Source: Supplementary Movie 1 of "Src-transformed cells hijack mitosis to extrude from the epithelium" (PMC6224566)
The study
The authors switch on the oncogene vSrc in scattered cells of the enveloping layer (EVL), the simple flat epithelium covering the early zebrafish embryo, and film how these cells behave among normal neighbours in the living embryo.

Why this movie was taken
It is the basic description of vSrc-expressing cells in the EVL. Embryos carry Krt18:Lifeact-Ruby (red, an actin marker expressed specifically in the EVL) and Krt18:KalTA4-ERT2 (tamoxifen-inducible Gal4 in the EVL), and were injected with UAS:EGFP-vSrc, giving mosaic expression (green marks vSrc-expressing cells). Tamoxifen was added at 50–70% epiboly; embryos were mounted in agarose about 2 h later. Single panel, confocal xy view of the embryo surface, 25x water-immersion lens. Time 0 is the tailbud stage (about 10 h post fertilization). The printed clock runs from 0:00:00 to about 3:04:52 (h:min:s), although the caption says movies were taken over 4 h; the frame interval is not stated. Scale bar 40 µm.

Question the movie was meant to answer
How do the shape, position and actin signal of vSrc-expressing cells change over time, compared with neighbouring cells in the same epithelium?

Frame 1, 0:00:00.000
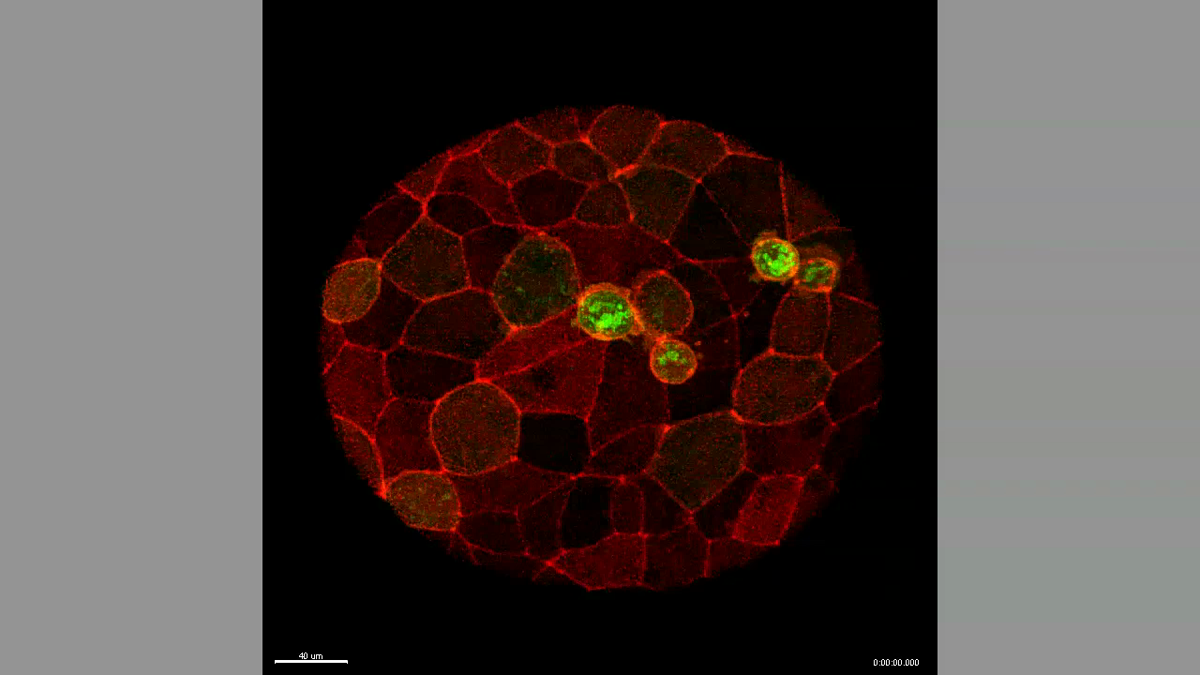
The enveloping layer is a one-cell-thick, flat epithelium that seals the early embryo. Its cells normally stay broad and thin, held by apical junctions and an actin cortex under tension, so neighbours pull against one another and meet along fairly straight edges. vSrc is a Src kinase without the normal autoinhibitory brake. In other epithelia, it loosens cadherin and matrix adhesions and drives actomyosin remodelling. Switching it on in scattered cells asks how a transformed cell behaves while normal neighbours still hold it.

At tailbud, hours after tamoxifen, the mosaic already spans a range of states. Most cells lack clear EGFP-vSrc and form a continuous polygonal sheet, with Lifeact at thin borders. Several weakly expressing cells remain broad, about 45 µm across, but bulge outward against their neighbours, suggesting raised cortical tension, altered adhesion or preparation for division. The strongest expressers are nearly circular, only about 25–30 µm across, with dense cortical Lifeact, ragged fringes at some edges and EGFP-vSrc in internal clumps, probably on endosomal or perinuclear membranes. A companion side view of the bright central cell shows it already domed about 17 µm above the actin sheet, with its base still at sheet level, so it has exchanged width for height without leaving. Rounding therefore appears to track vSrc level, although one moment cannot show the order of events, and mitotic rounding could explain individual cells.

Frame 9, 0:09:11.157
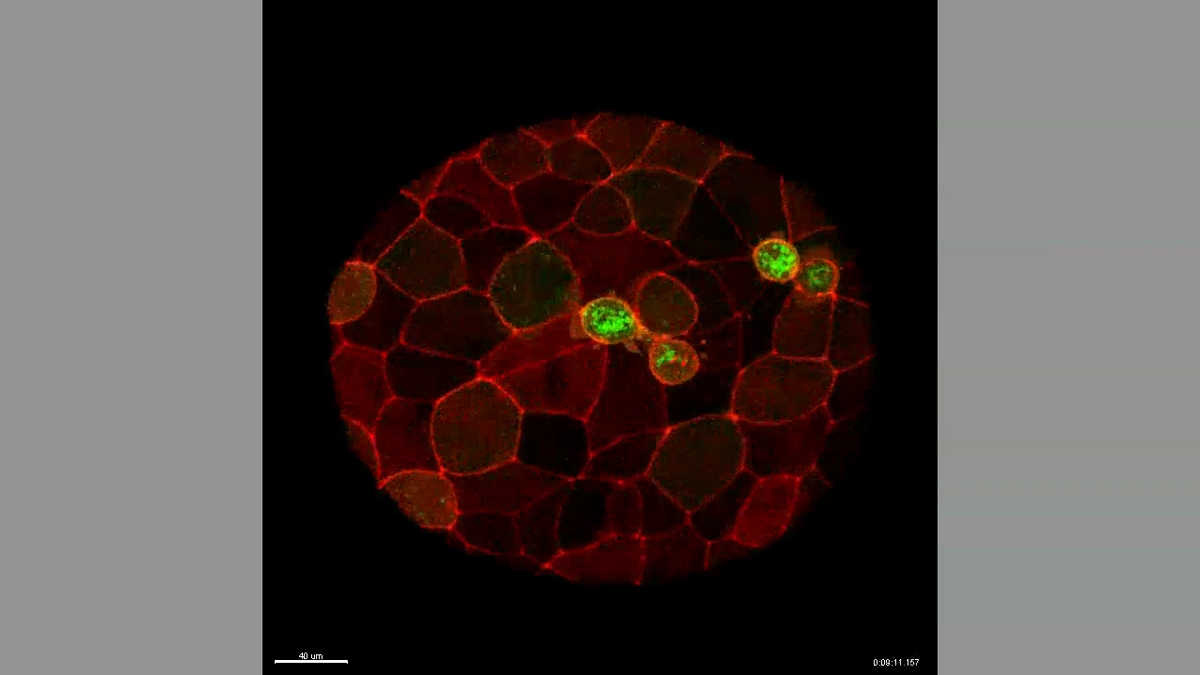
The strongest expressers keep their compact shape while their edges stay active, so vSrc is driving ongoing cortical remodelling rather than leaving an inert round cell. Over about nine minutes, the brightest central cell goes from nearly circular to slightly oval. Thin ragged flaps carrying Lifeact and EGFP-vSrc change shape around it and become broader on the side away from its small rounded partner. These are probably lamellipodia or ruffles, fed by Src signalling to Rac and Arp2/3, although blebs are possible. Its internal EGFP-vSrc clumps rearrange into a more filled pattern, consistent with moving endosomal membrane or a shifted optical plane. The small partner stays round as its EGFP clumps gather toward one side.

The surrounding cells keep the same neighbours and continuous Lifeact borders, and the broad weak expressers remain broad. No rounded cell forms a cleavage furrow, which weakens the mitotic explanation without excluding it over so short an interval. None has visibly left the sheet.

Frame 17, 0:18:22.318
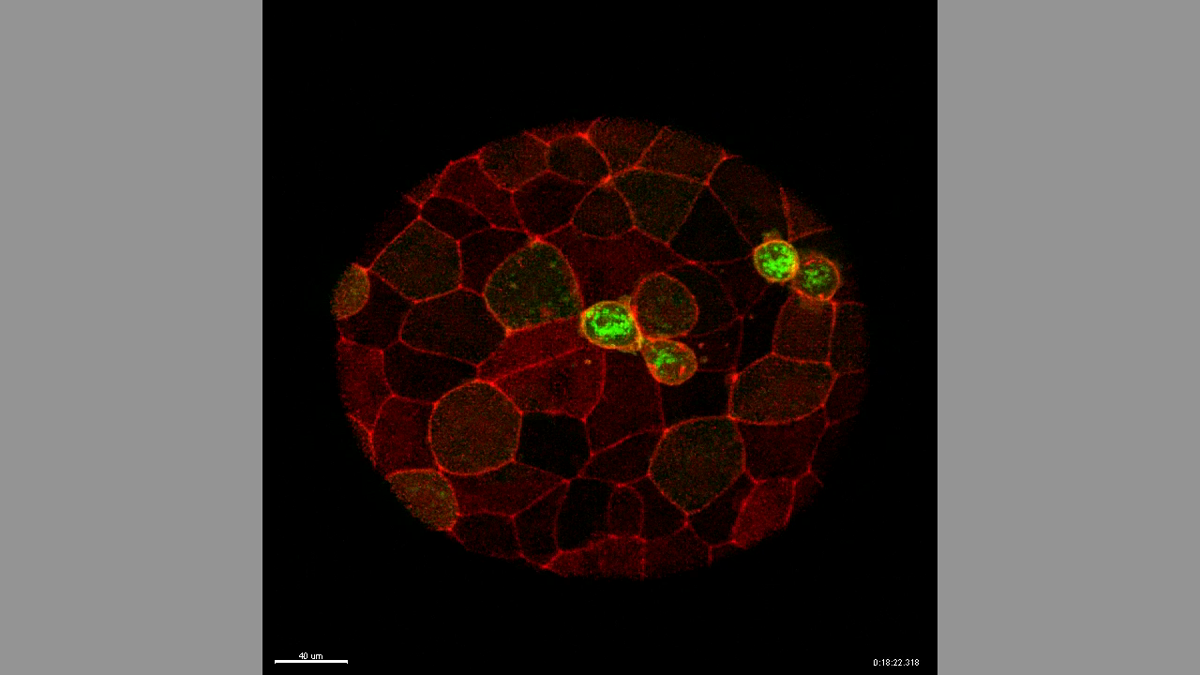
The strongest vSrc cells keep remodelling their edges, and the bright central cell begins to reach below the sheet as well as bulging above it. A companion side view shows a blunt foot forming on the side facing its small partner and dipping several micrometres beneath the actin layer by 0:18, while its domed top stays above. A cell that grows both up and down is losing its flat apical-basal shape, probably as contraction and altered adhesion act at different levels of its cortex. From the surface, the same cell draws in the broad flap on the side away from its partner, while a narrow protrusion persists beside the neighbouring weak expresser.

A Lifeact-positive speck appears just beneath it early in the interval, then sits separately over a normal cell. It is probably a shed piece of protrusion, though a thin tether is possible. The small partner changes from round to teardrop-shaped, tapering toward the bright cell, which suggests that adhesion or a shared process still pulls on it.

The broad weak expresser beside this group gains EGFP-vSrc puncta but does not shrink, consistent with rising expression or endosomal loading before any rounding. Normal neighbours keep their contacts and Lifeact borders, and there is still no furrow, further weakening the mitotic explanation.

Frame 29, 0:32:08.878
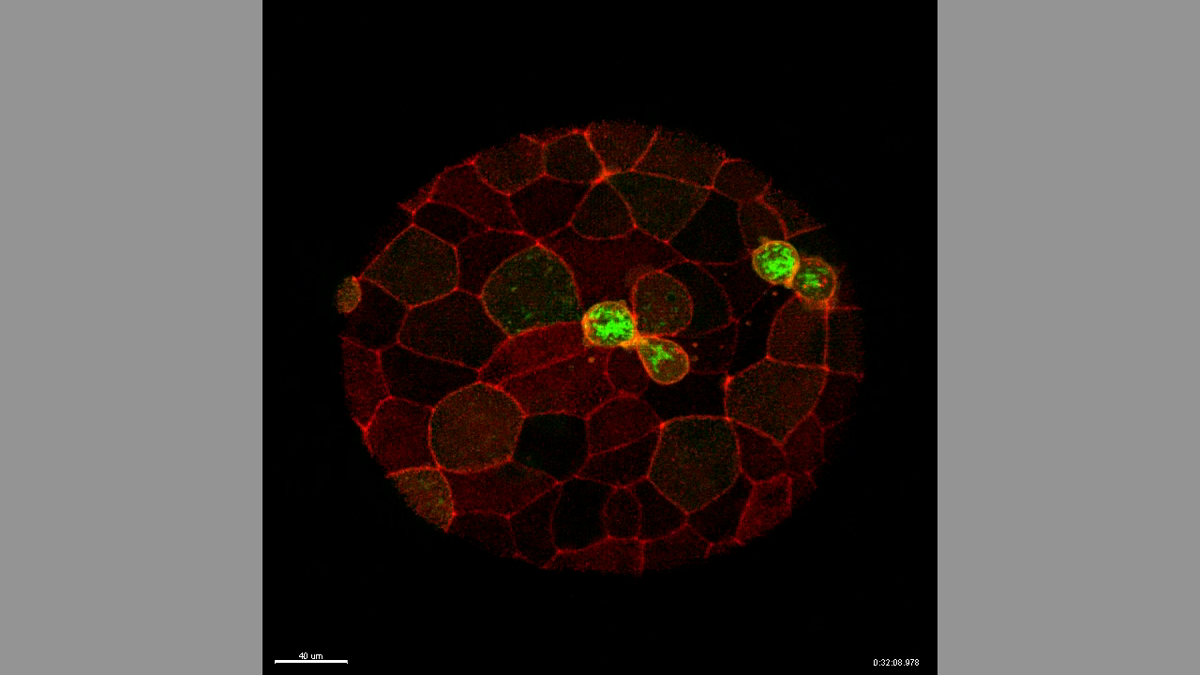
The strongest vSrc cells pull further into compact shapes while staying attached to each other. The brightest central cell goes from oval back towards round, so its earlier elongation was reversible. A companion side view now shows two blunt feet beneath it, dipping below the actin layer, under a body that still domes above. Its small partner develops a clearer teardrop taper, ending in a Lifeact- and EGFP-rich junction with the bright cell. Persistent adhesion under actomyosin tension probably holds this point while the rest of the cortex contracts. The speck over the normal cell is still separate, favouring a shed fragment. The other bright pair stays round with small, changing fringes.

An EGFP-negative cell beneath the central group divides. It is a single long cell until about 0:25; a Lifeact border then crosses its middle, and within about three minutes the halves have curved away from each other as two convex daughters. Normal cells next to strong vSrc expressers can therefore still enter and finish division. Similar new borders near the bright pair and toward the lower rim are probably divisions too, but their furrows are less clear. The broad weak expressers have not shrunk.

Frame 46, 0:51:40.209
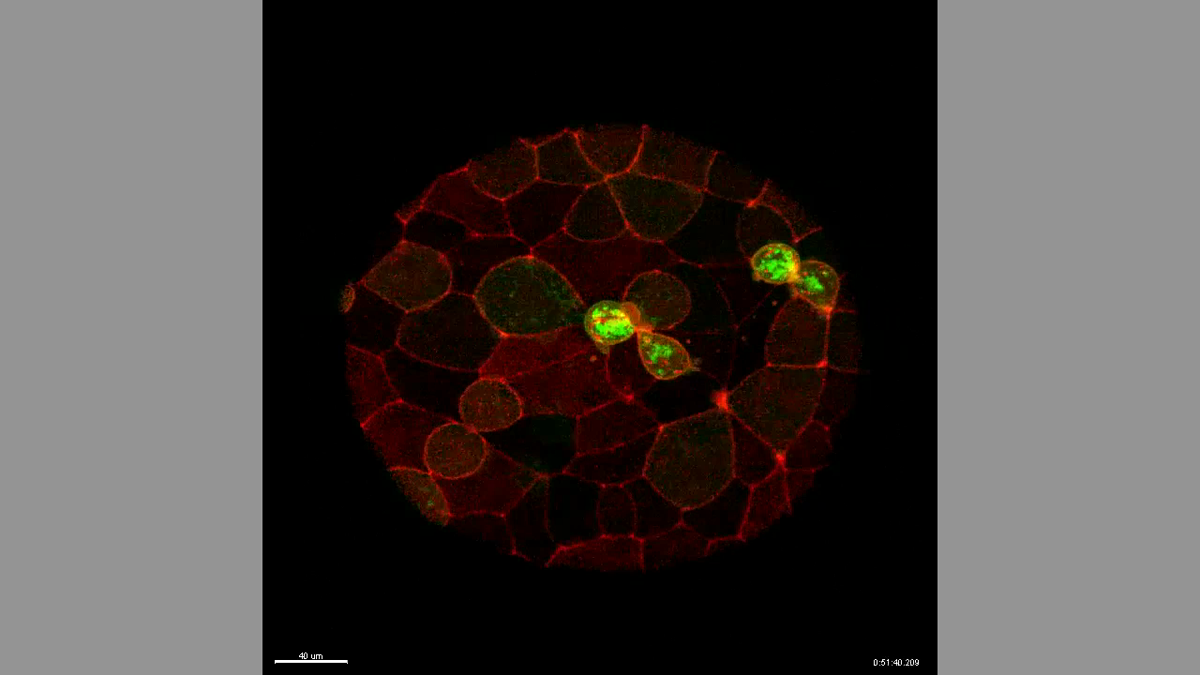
The bright central cell moves its actin from its outer rim to its base, a sign that contraction is concentrating at the level of the sheet. Rim Lifeact falls from about 1.3 times the brightness of flat-cell borders at 0:32 to slightly below them at 0:51, while internal Lifeact rises. Over its contact side it appears to extend a rounded lobe, but a companion side view places this lobe at the cell's base, below the actin layer, so it is a basal protrusion, perhaps a bleb. Its partner becomes angular and sends out a small process at its far end. The broad EGFP-positive neighbour tapers into a teardrop pointing at the central cell, suggesting pulling through a shared adhesion.

A faint expresser or normal EVL cell near the lower-left rim divides. It starts about 50 µm across, elongates slightly, then furrows across its short axis around 0:44. By 0:48 it is two round daughters, each about 33 µm wide and still touching. Actomyosin ring constriction presumably drives this. Mitotic rounding therefore explains this cell's earlier bulge, and other broad, convex cells need the same caution.

Lifeact also concentrates at vertices between flat cells, most strongly where a short border collapses, probably by junctional contraction.

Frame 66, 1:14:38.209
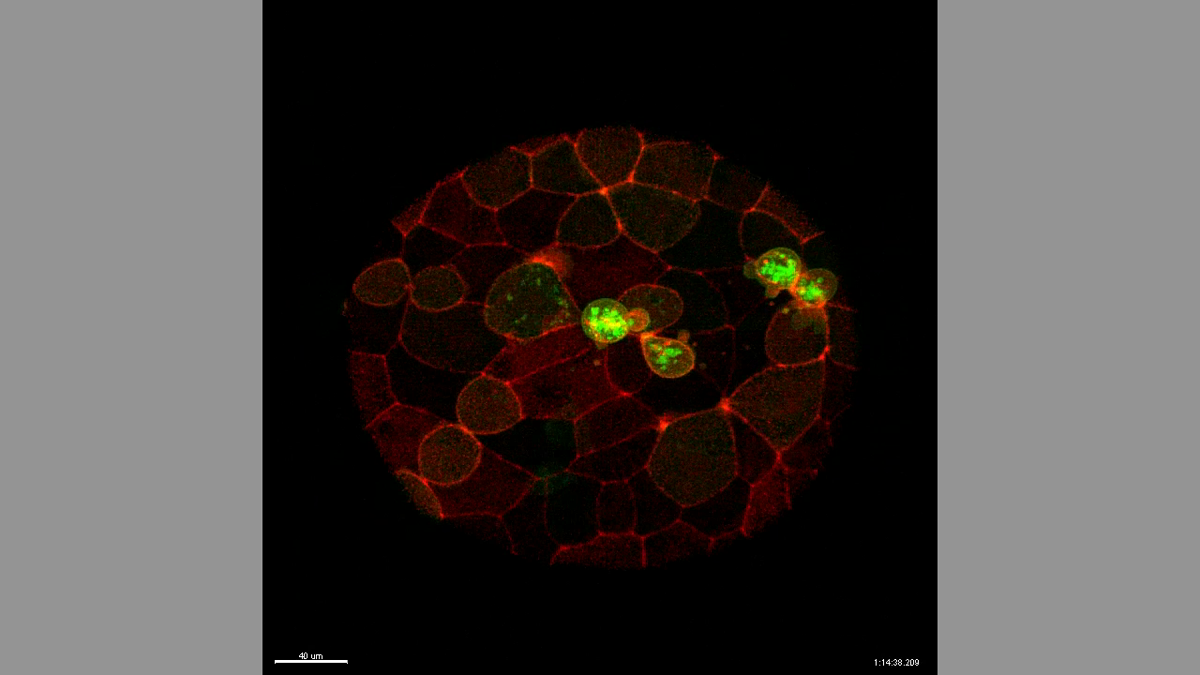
The broad EGFP-positive neighbour of the central group now begins to compact, the first sign in this movie of a flat vSrc cell moving toward the rounded state. Its EGFP-vSrc puncta enlarge and brighten, its width falls from roughly 60 to 48 µm, and it draws in the taper that pointed at the central cell. From early in the interval, Lifeact builds into a flared patch at its opposite vertex, so local actomyosin contraction or ruffling probably accompanies rising vSrc, though this is still one cell.

The bright central cell is squeezed into an upper and a lower part. By 1:14 its Lifeact forms a ring narrower than its EGFP-vSrc body, which overhangs it, and a companion side view shows a rounded body above the actin layer and a lobe pushing below it. Constriction at sheet level is the likely cause. Seen from the surface, that lobe spreads and then shrinks to a small sphere. The partner loses its far process, and the other pair puts out fresh rounded flaps, resembling blebs.

A convex cell at the left rim divides between about 0:55 and 1:00, reinforcing the mitotic explanation for such cells. The earlier lower-left daughters remain round, so they have been slow to reflatten. Among flat cells, one vertex loses its Lifeact focus as another gains one, suggesting transient contraction.

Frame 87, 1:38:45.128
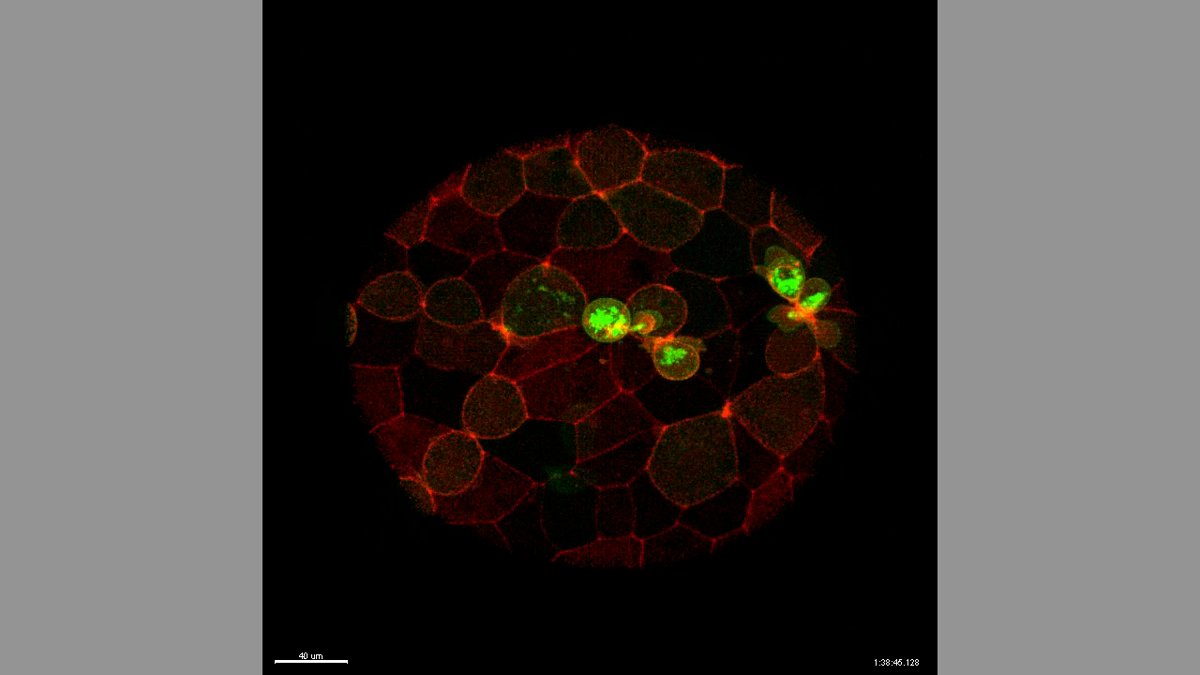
The bright central cell is splitting across the sheet. The EGFP-rich tongue that enters the lobe facing its partner is its basal part: a companion side view shows a round body above the actin layer narrowing to a neck, then a lobe reaching more than 10 µm below. Membrane carrying vSrc is therefore moving down as well as up, as if one cell were being extruded in both directions, probably pinched by contraction near its junctions. The partner, meanwhile, gains a Lifeact-rich cap at that contact, loses its teardrop taper and rounds up, with Lifeact-rich folds spreading at that end.

The broad EGFP-positive neighbour stops narrowing, holding at about 47 µm, so my earlier reading of a move toward the rounded state was premature. Its outline smooths and its side now abuts the bright central cell. The Lifeact flare at its upper vertex shrinks to a point, then a new focus forms at its lower-left vertex, so contraction or ruffling seems to shift between corners rather than tighten the whole cortex.

The other pair also changes shape: its EGFP-filled bodies narrow while petal-like lobes radiate from a Lifeact-dense hub, suggesting blebbing or ruffling around a contractile focus. The lower-left daughters are still round, and one flat-cell vertex loses its Lifeact focus.

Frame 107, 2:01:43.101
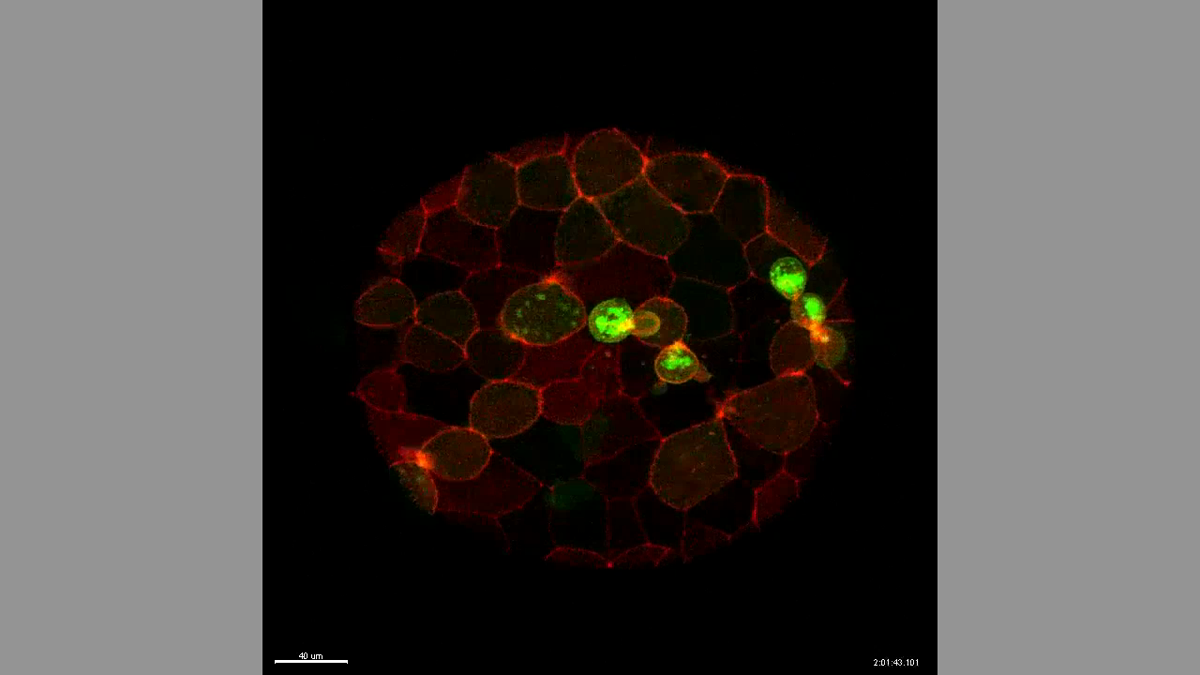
The central cell stays dumbbell-shaped across the sheet: a companion side view shows a smooth sphere above the actin layer, joined by a neck to a lobe below. Seen from the surface, that lobe shrinks to a small sphere and then lengthens. The strongest vSrc cells otherwise draw in most of their protrusions and become smoother and rounder. In the far pair, the petals retract over about 15 minutes, leaving two EGFP-filled beads chained to a Lifeact-dense hub, with one large lobe remaining beyond it. The central cell's partner loses the folds at their contact and later buds small blebs or ruffles on its opposite side. The smooth upper bodies now have weaker rim Lifeact than flat-cell borders, so the actin that shapes them seems to lie mainly at necks and hubs.

The broad EGFP-positive neighbour flattens into an oval, about 41 to 35 µm across its short axis, while its Lifeact focus returns to the upper vertex. The lower-left daughters also become oval late on, so tissue-wide deformation may contribute. A strong Lifeact hub builds beside one daughter, probably junctional contraction.

Normal cells keep dividing: one between the broad neighbour and the left-rim daughters finishes near 1:42, and one just below the central group is cleaving at 2:01.

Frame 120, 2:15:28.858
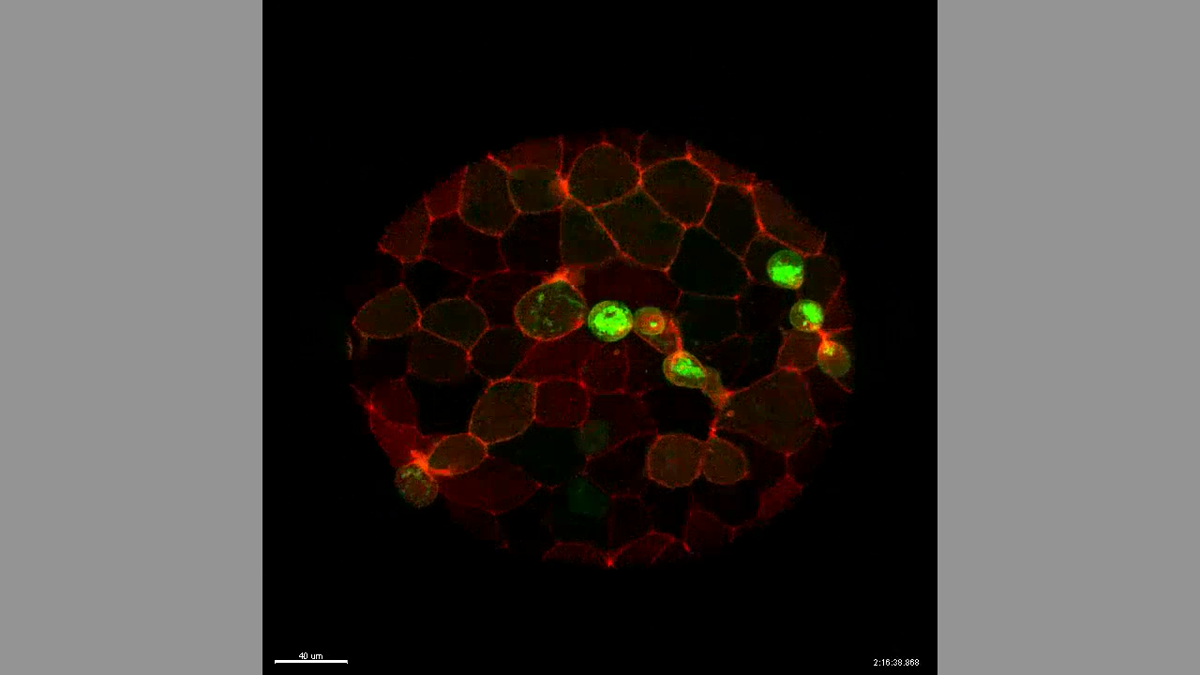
The bright central cell breaks in two across the epithelium. In a companion side view, the neck between its upper body and lower lobe is almost closed at 2:10:54 and gone by 2:12:03, leaving a sphere about 27 µm wide above the actin layer and a smaller piece below it. From the surface, the same scission appears as the bridge thinning away to leave a small sphere with a bright core. No nucleus is marked, so this cannot be called a cell division; contraction at the neck probably severs the cell as both ends leave the sheet.

The faint cell between the central cell and its partner narrows after about 2:09 into a Lifeact-rich strip, probably by apical constriction or pulling. The partner becomes a teardrop whose far process reaches a Lifeact-rich vertex of the flat sheet. The two far beads lose contact with each other by about 2:06.

A broad, faint or EGFP-negative cell beside the lower-right flat cells divides for comparison. About 47 µm wide, it starts to pinch near 2:11 and is two touching daughters in the plane of the sheet by 2:14. The broad EGFP-positive neighbour resumes compacting, from about 45 to 37 µm wide, beneath a broader Lifeact flare. At the lower-left rim, an EGFP-punctate cell also becomes round.

